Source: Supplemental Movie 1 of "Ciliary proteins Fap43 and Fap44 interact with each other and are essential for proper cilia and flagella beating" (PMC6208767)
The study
The authors remove Fap43p, Fap44p or inner dynein arm heavy chains in the ciliate Tetrahymena thermophila and test how this affects cilia, ciliary beating and cell swimming.

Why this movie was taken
It is most likely the wild-type reference for comparing the swimming of control and mutant cells. Live Tetrahymena cells swim freely and are recorded with a video camera at low magnification. There is one greyscale panel with a dark background; no fluorescent marker is described for these recordings. Swimming paths in the paper were measured over 3.2 s, but the frame interval and duration of this file are not stated. There are 120 frames, with no printed clock, label or scale bar.

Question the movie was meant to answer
How do the cells move through the medium, along what kind of paths, and how far do they travel during the recording?

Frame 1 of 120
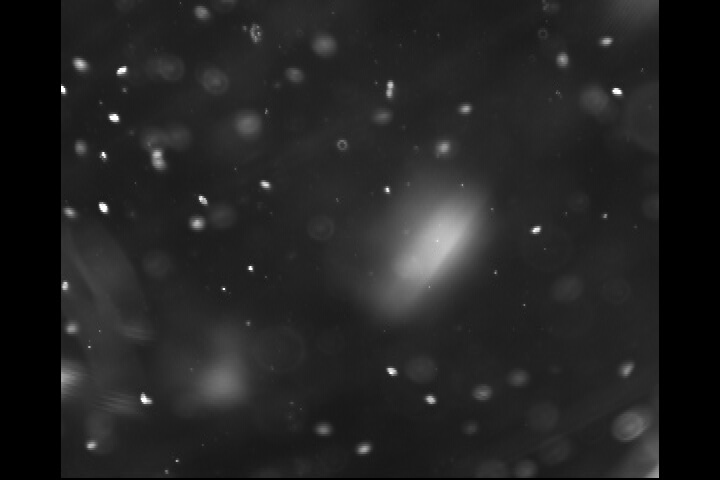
Each small, bright oval is probably a single Tetrahymena cell, a ciliate about 50 µm long that scatters light against the dark medium. Its cilia, known to number in the hundreds and to run in lengthwise rows, are far too fine to resolve here. In each cilium, dyneins slide neighbouring microtubule doublets, and the axoneme turns that sliding into a bend. Outer arms mainly set beat frequency, while inner arms shape the bend. Fap43p and Fap44p belong to the complex that tethers the motor heads of the two-headed inner arm dynein, I1/f. Coordinated strokes along the rows normally drive the cell forward while it rotates, tracing a helical path. The recording therefore reads out axonemal function as path shape and distance, probably in wild-type cells as the reference for the mutants.

At this moment the cells are spread singly through the medium with their long axes pointing in different directions, so they share no obvious heading. They seem to occupy several depths, since crisp ovals lie among faint discs that are probably defocused cells, though some could be debris. One paired body may be a dividing cell or two overlapping neighbours. A single frame cannot show who is swimming; displacement in later frames will.

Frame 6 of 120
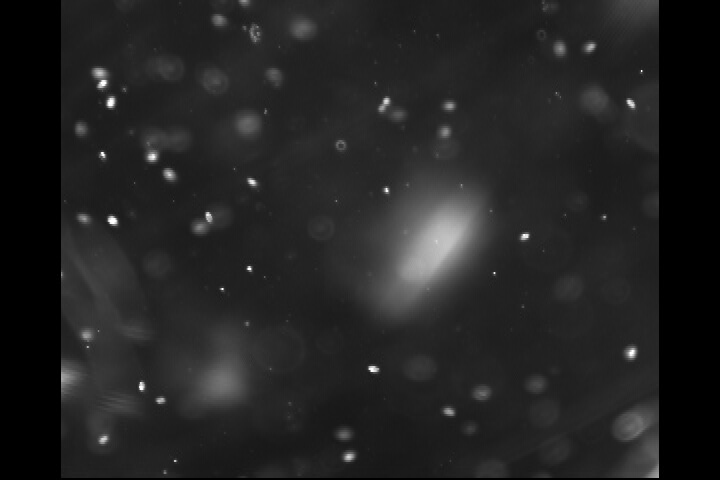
The cells are swimming under their own power. Over five frames most in-focus cells advance steadily by roughly one and a half to two body lengths, in many different directions, which a shared current could not produce. At this scale viscosity stops a cell almost as soon as its cilia stop, so this even progress implies continuous beating, with dynein arms probably driving repeated power strokes. Most cells keep nearly straight headings, but one near the upper left traces a tight arc as its long axis turns, probably because the stroke is unbalanced around its body. Cell rotation and helical pitch remain unresolved.

Two close pairs, one upper left and one lower left, separate as their members head different ways, so these were chance overlaps. Another pair, above centre, travels and tilts together and may be a dividing or mating pair. My earlier reading of the faint discs was too broad: some move as defocused cells should, but many stay fixed and are probably debris or non-swimming material.

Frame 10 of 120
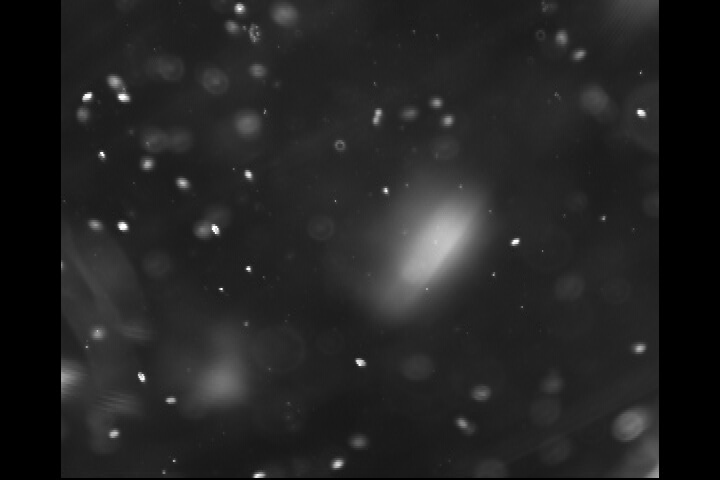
The cells keep cruising at a steady pace: most advance by about one body length over these four frames, in similar small steps with no visible stop or reversal. This fits uninterrupted beating, with no sign of the reversed stroke that produces an avoiding reaction in ciliates. Most hold their headings, but the upper-left cell continues its arc, its path bending from oblique to nearly level as its body turns. Another cell to its lower right swings more gently, so curvature varies between cells; each path could be a steady turn or part of a wide helix.

The pair above centre still moves as one, roughly along its shared long axis. That end-to-end arrangement favours a dividing cell over a mating pair, though it is not resolved. A sharp cell slides across a slower, blurred neighbour without deflection, probably at another depth; the blurred cell's apparent slowness may partly reflect swimming in depth. Several bright specks stay put, which again argues against bulk flow.

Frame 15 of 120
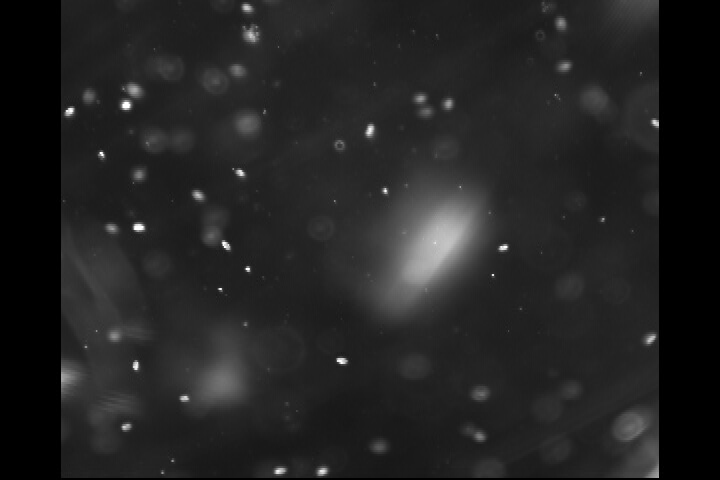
The cells go on swimming steadily. Most advance about one to one and a half body lengths on their own headings, with no visible reversal, so forward beating is probably uninterrupted.

The new detail is that some cells swim partly in depth. Near the upper left, one of two adjacent cells curves from down-right to slightly down-left while its oval outline becomes round and it covers less distance than its neighbour. It is probably tipping toward the viewing axis as it turns, as on a steep helix or tight arc. A truly slower stroke is also possible, but the change in outline favours tilt. Another cell nearby blurs as it advances, probably leaving the focal plane. Projected paths therefore underestimate distance for such cells.

Cells cross at the far left and above centre without obvious deflection, probably at different depths. The paired body stays together, but its two lobes are now less distinct, so the dividing-cell reading remains tentative.

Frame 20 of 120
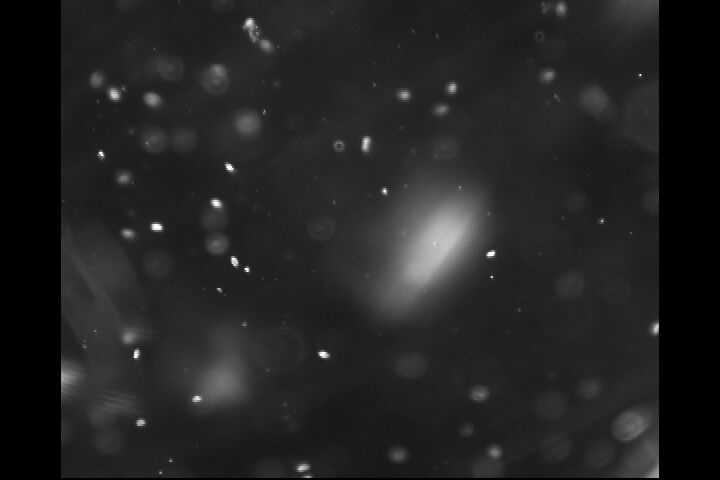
The cells keep beating forward, most advancing about one to one and a half body lengths with no visible reversal. The clearest result is the turning cell near the upper left, which swings on from down-left to up-left while its round outline becomes oval again along the new heading. The returning outline supports tilt over weakened beating; it was probably pointing partly along the viewing axis mid-turn. Its step stays comparable to its neighbours', so it may be following a helix seen nearly end-on, or its stroke may be asymmetric around its body.

At the top, one cell emerges from a fixed clump as another comes down toward it. The newcomer curls from rightward through downward to down-left while still above the clump, so it is turning before it arrives; neither shows an avoiding reaction. The cluster above centre splits left, right and up, so those are independent swimmers. The elongated paired body still travels together, now nearly upright. Cells are also leaving at the edges, which cuts their measurable paths short.

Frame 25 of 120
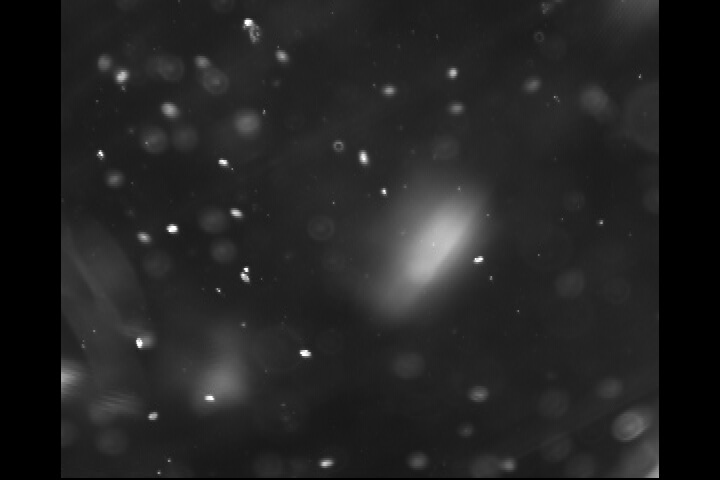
The turning cell near the upper left keeps rotating its heading the same way, from up-left through upright to up-right, and its path bends with it. It headed upward at the start and has come back to that heading about 17 frames later, so it has now completed one clockwise turn. It does not return to its starting point, however: the turn has carried it about one to two body lengths upward. A coil that advances as it turns is what a helix seen steeply in depth would look like; a stroke unbalanced around the body would also bend the path.

Most other cells beat steadily, advancing about one to one and a half body lengths. One cell swims right beside a fixed bright speck without reversing or sharply turning, so either it passes at another depth or any contact is too weak to trigger avoidance. Speeds do vary: a sharp cell left of centre covers only about half the usual distance while its axis levels out, perhaps from tilt or weaker thrust.

The paired body still advances along its axis but now looks like one shorter oval, probably because it is tipping in depth. Chance pairs parted within a few frames, whereas this one has held together, so a dividing cell remains the better reading.

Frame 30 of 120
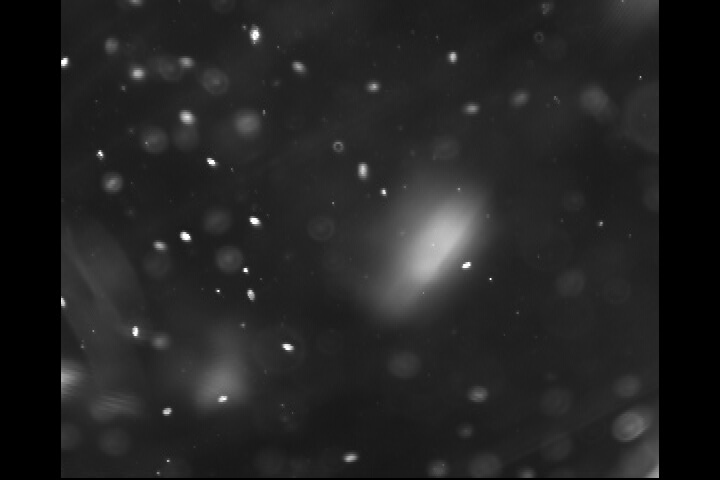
The turning cell near the upper left keeps bending its path the same way, its heading now flattening from up-right to level rightward. Having already completed one clockwise turn, it is starting a second, displaced upward from the first, at much the same pace. A sustained, advancing coil favours a helix seen steeply in depth, though a stable ciliary asymmetry could contribute.

A sharp cell left of centre, apparently the slow one from my last note, hints at the helix more directly. It dips slightly, levels, then rises again as it moves left, with its axis tilting to match, and advances at nearly the ordinary pace. That favours a passing tilt over lasting weak thrust, though this is only a fragment of a wave.

Elsewhere cells beat forward without visible reversal, mostly covering one to two body lengths; one near the bottom goes furthest. The cell beside the fixed speck leaves it behind. The cell at the top clump curls from rightward to downward across it, its second clockwise turn there. Neither shows avoidance. A round, blurred cell at the left barely shifts, perhaps swimming mainly in depth.

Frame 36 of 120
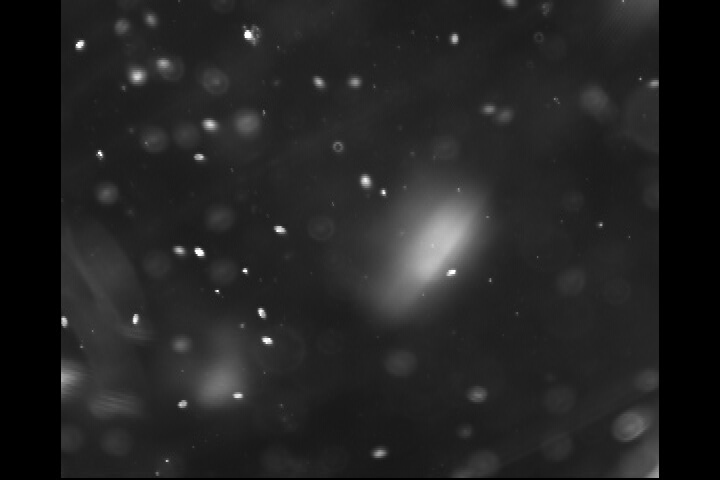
The cells keep swimming forward, most in-focus ones covering about one to two body lengths with no visible stop or reversal. The cell near the bottom again goes furthest, so it may be beating more effectively or simply swimming flatter in the focal plane.

The round, blurred cell at the left shifts by about a body length, and its outline fades and widens in the later frames. This supports swimming partly in depth, so its short projected path need not mean weak cilia.

Gentle bends appear in several cells. One at the far left bows slightly left and then right as it rises, its axis tilting to match, while another at upper left curves from up-left to level. Part of a helical wave or a mildly uneven stroke would explain either. The looping cell moves right, dips and turns back to the left, rounding the far side of its second clockwise coil with little net travel. The cell at the top clump also turns clockwise, from downward through leftward to upward, while staying over the clump.

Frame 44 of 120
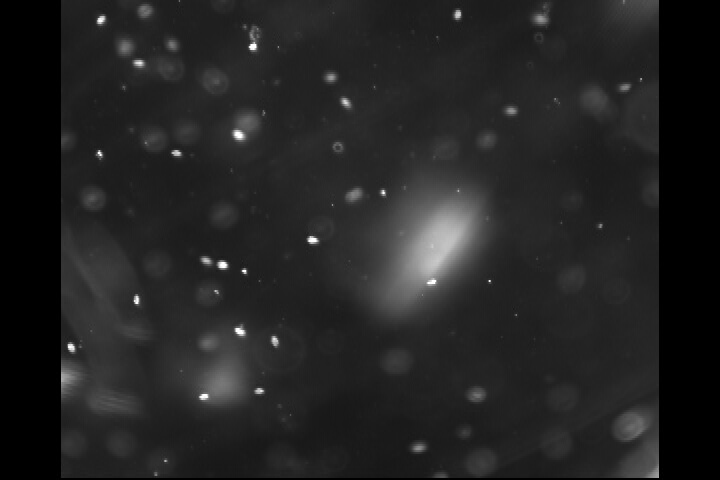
The cells keep beating forward at a steady pace, most covering about two to two and a half body lengths over these eight frames. The cell near the bottom still travels furthest, about three, and no cell visibly reverses.

The cell at the top clump starts another clockwise coil: it moves right, swings downward, then drifts slightly left, ending about one body length lower. It was already circling before it reached the clump, and each turn takes about 11 or 12 frames, so contact is unlikely to be the cause. A helix seen nearly end-on, or an uneven stroke, fits better than an avoiding reaction. The looping cell at upper left meanwhile swings from leftward to upward, completing its second clockwise turn, and blurs as it climbs; its slower coil, about 20 frames, also keeps advancing.

Above centre, the elongated paired body bends from nearly straight down to down-left. It looked almost round, then lengthens along the new heading and dims, so it was probably tilted in depth and is now leaving focus.

Several cells cross and separate on unchanged headings, while two at left swim side by side, so neighbours show no clear effect on each other's beating.

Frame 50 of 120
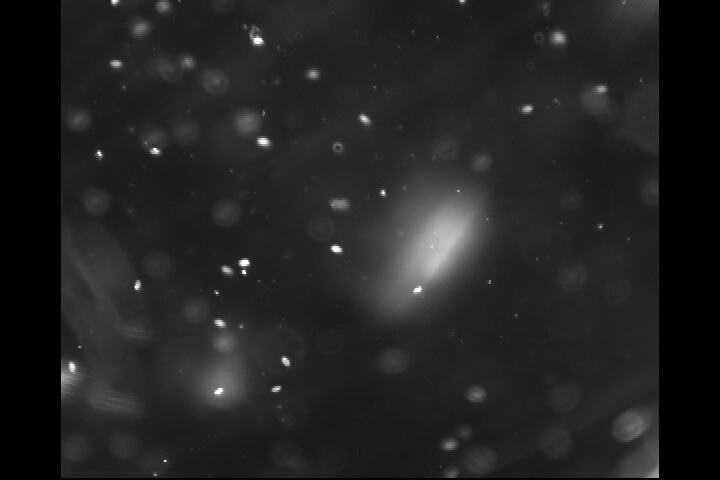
The cell at the top clump keeps circling clockwise: it drifts slightly left, climbs, then moves right again, on a coil less than one body length across. It has repeated this turn several times, without ever backing and at a steady rhythm, which argues strongly against an avoiding reaction. The steadiest explanation is a helix seen nearly end-on, the cell swimming mainly along the viewing axis, though a biased stroke could still contribute. The other looping cell, now blurred, arcs from upward to up-right in the same sense.

The dim, elongated paired body above centre curves from down-left to nearly level, its axis swinging with the path in the same rotational sense. It travels as one and stays longer than its neighbours, so a dividing cell remains likely.

Most other in-focus cells advance one to two and a half body lengths, with no visible reversal. The two left-hand cells that travelled together now diverge: the leader bends slightly upward over a fixed speck while the follower continues downward. Their parallel run was therefore probably coincidental.

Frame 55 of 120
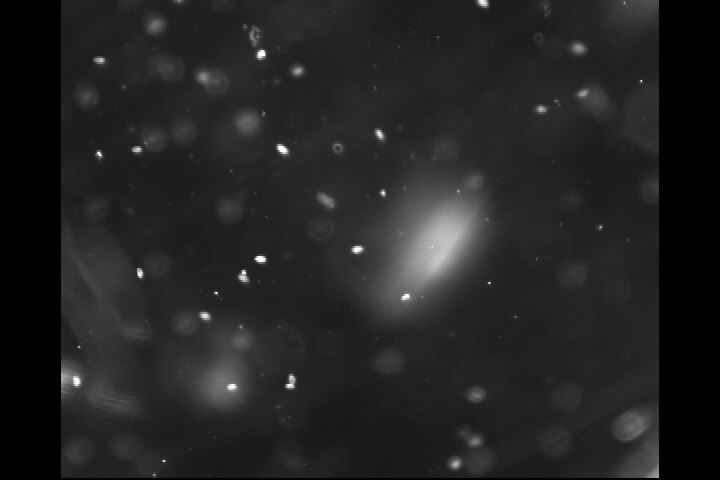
The cells keep beating forward, most covering one to two body lengths without visible reversal. The cell at the top clump now slips about one body length down and clear of it, continuing from rightward to downward in the same sense as its earlier loop. Because it turns the same way once clear, contact probably was not the main cause; a biased stroke or steep helical coil remains likelier.

The dim, elongated body above centre also keeps turning, from level to up-left, with its axis following. These two and the earlier looping cell all turn clockwise as viewed, which may reflect a shared handedness of the ciliary stroke, but three cells are too few to show it. Other paths differ: one cell left of centre steepens clockwise, while the one below it levels out the opposite way.

A cell swims onto a fixed speck as another moves away, and two lower cells converge until they overlap. None visibly backs up, so contact, if any, has triggered no avoiding reaction.

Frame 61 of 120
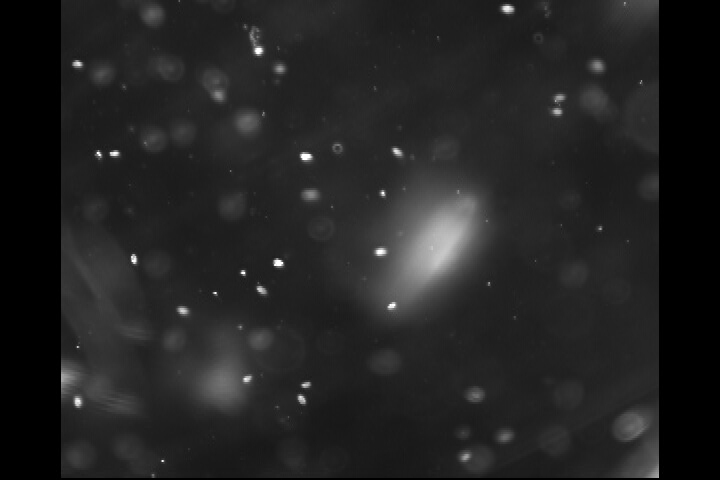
The top-clump cell keeps circling. Now clear of the clump, it swings left, then climbs back toward its edge, on about its fourth clockwise circuit, netting under half a body length. The coil keeps the same size and rhythm away from the clump, so nearby material is not confining it; a tight helix seen nearly end-on is more likely. The blurred looping cell at upper left now turns upward, toward the edge of the field.

The dim paired body above centre keeps moving left and slightly up, but its axis swings back from oblique to level as its outline shortens and brightens. It is probably tilting in depth along a shallow wave, so its axis need not turn steadily clockwise, and the hint of shared handedness weakens. It is still longer than its neighbours and has not separated, so a dividing cell remains possible.

Most other cells advance one to two and a half body lengths without reversing. The two overlapping lower cells merge briefly, then part, their headings fitting a crossing better than a rebound. Another leaves the fixed speck left of centre, again without an avoiding reaction.

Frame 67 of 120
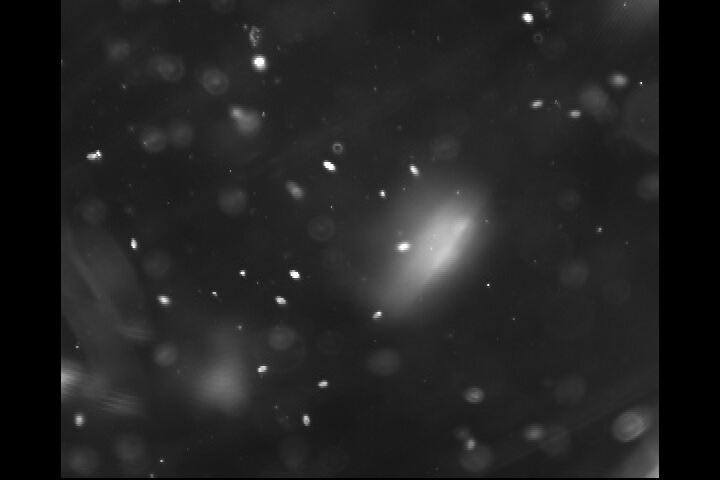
The dim paired body above centre gives a better hint of helical swimming. It travels left and slightly up while its axis swings from nearly level back to oblique, turning more than its path does. After the opposite swing in the last interval, this suggests a body wobbling around its course, as expected if ciliary rows drive rotation as well as thrust. A change in stroke balance remains possible, and spin is still unresolved.

The cell at the top clump shifts slightly right, drops, then drifts left, moving from its fourth into its fifth clockwise circuit and ending about a body length lower. A blurred neighbour swims leftward until their images merge, but contact cannot be established.

Most other cells beat forward without visible reversal, advancing about one to two body lengths. At right, two cells swim apart from a fixed speck; at left, another reaches one, too recently to judge its response. Two cells near centre steepen clockwise while another tilts the opposite way, so turning shows no common handedness.

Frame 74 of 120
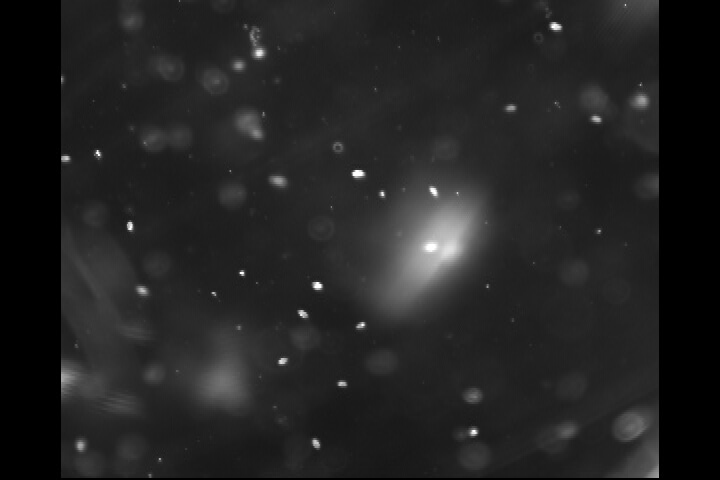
Helical swimming now shows as a repeating wobble in two bodies. The dim paired body above centre keeps moving left and slightly up while its axis swings from steeply oblique back to nearly level, having tilted to level, to oblique and to level again on one largely steady course. A sharp cell climbing along the left side shows it better: its path weaves left and right by about a third of a body length, its axis swinging in step, about once every 14 frames since frame 30. Ciliary rows that drive rotation as well as thrust fit this rhythm better than one change in stroke balance. Spin itself remains unresolved.

The cell at the top clump swings left, climbs and moves right, following its fifth clockwise circuit with less than one body length of net travel. Its blurred neighbour emerges and continues left, so their merging was a crossing, probably at different depths.

Most others advance about two body lengths without reversing, including the cell that had reached the speck at far left and now swims away leftward. Near the bottom right, one cell shifts less than a body length while its outline becomes compact and bright, probably because it is coming into focus as it swims partly in depth.

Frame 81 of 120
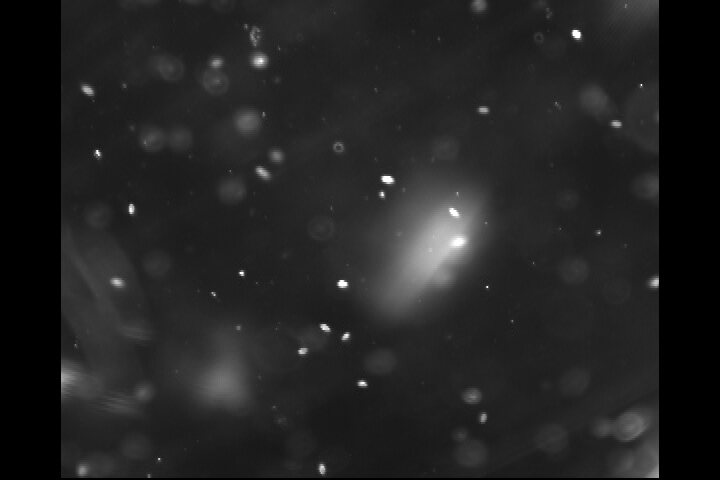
The cells keep beating forward, most advancing about one to two body lengths, and another swimmer now shows the wobble expected of helical swimming. Right of centre, one cell follows an almost straight down-right course while its axis swings from steep to about 45°. Ciliary rows that drive rotation as well as thrust could tilt the body this way while barely bending its path. The dim body above centre also tilts back to oblique, repeating its rocking as it moves up-left. Spin remains unseen in both.

The compact cell near the bottom right lengthens into an upright oval as it climbs, supporting the view that it was tilted in depth rather than beating weakly.

The cell below the top clump slips slightly right, drops, then edges left, going from its fifth into its sixth clockwise circuit. Its image is blurring, so it is leaving the focal plane while its coil keeps its rhythm. This is what a tight helix running along the viewing axis would give, and confinement by the clump becomes unlikely. Below centre, three cells approach one another without reversing.

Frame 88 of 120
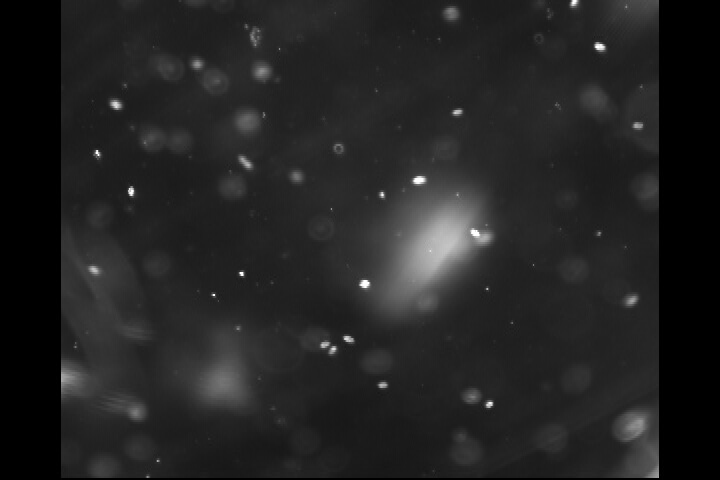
Helical swimming now has firmer support, because the cell right of centre repeats its rocking. It keeps a nearly straight down-right course while its axis steepens and then returns to about 45°. Just left of it, another cell swims steadily right as its axis passes from slightly down-tilted to slightly up-tilted. Ciliary rows that spin the body as well as push it would rock the axis this way, although spin itself remains unseen.

The three cells below centre show no avoiding reaction. Two pass almost alongside in opposite directions, and one then comes beside the third, all holding course, so contact either did not occur or was too weak to trigger ciliary reversal.

The cell near the bottom right bends from upward to up-right and looks compact again, advancing about one and a half body lengths at its own rather slow pace; its path and axis swing together, as on a shallow helix. The blurred top-clump cell moves right, drops and edges left, on its sixth clockwise circuit and now about two body lengths below the clump. Most others advance one and a half to two and a half body lengths, still beating forward.

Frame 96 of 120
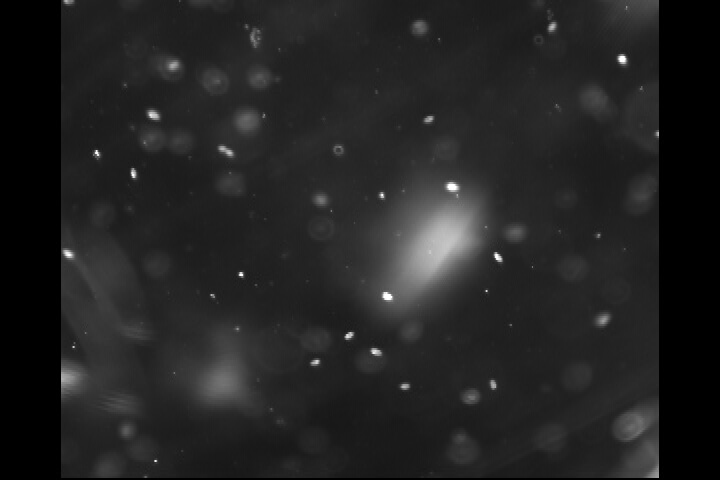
The cells are still beating forward, and helical swimming gains support from repeated rocking. The cell right of centre steepens again on its down-right course, its axis turning more than its path. The cell to its left crosses steadily rightward as its axis tips back from slightly up to slightly down. The elongated body left of centre also keeps moving up-left while flattening from steep to shallow. These wobbles fit ciliary rows that drive spin as well as thrust. The elongated body is back in sharp focus and clearly two-lobed, with a waist between end-to-end halves, as at the start of the recording. Having stayed joined throughout, it is probably a dividing cell.

The three cells below centre now separate on different headings without backing up, so their approach set off no avoiding reaction. Near the bottom right, the compact cell lengthens and climbs about two body lengths while its axis swings from up-right to slightly past upright. The blurred top-clump cell swings left and then right again on another clockwise turn, drifting lower and spreading as it leaves focus. A persistent coil that fades with depth fits a helix running along the viewing axis. Most others advance one and a half to three body lengths.

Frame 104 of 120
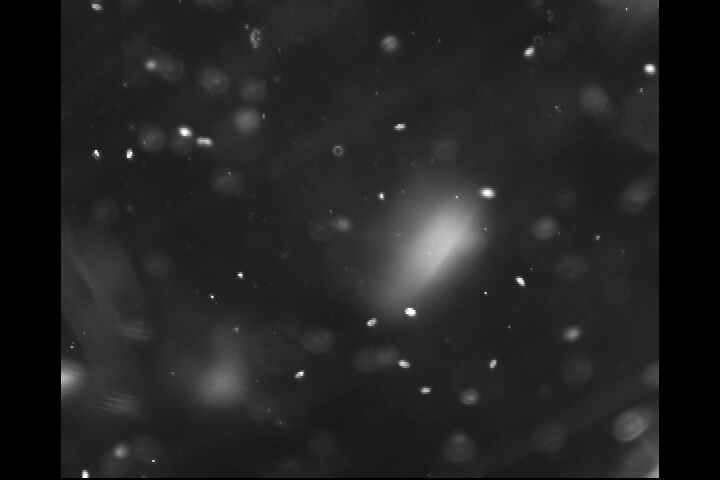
The cell near the bottom right strengthens the case for helical swimming. It climbs while its axis swings from just past upright back to up-right, and its path bends slightly left and then right in step, reversing its last swing. A shallow zigzag of path and axis together is what a helix looks like from the side, as expected if ciliary rows drive spin as well as thrust. The cell right of centre repeats its own rocking, flattening to about 35–40° and then steepening on its steady down-right course, though spin remains unseen in both.

Several blurred swimmers cover about two to two and a half body lengths, matching the sharp cells' one and a half to two and a half. Cells outside the focal plane therefore probably beat just as effectively, and blur alone is no sign of weak cilia.

At upper left, the elongated, two-lobed body flattens again as another cell approaches almost head-on. Neither has reversed, but they are still separate, so this does not yet test avoidance.

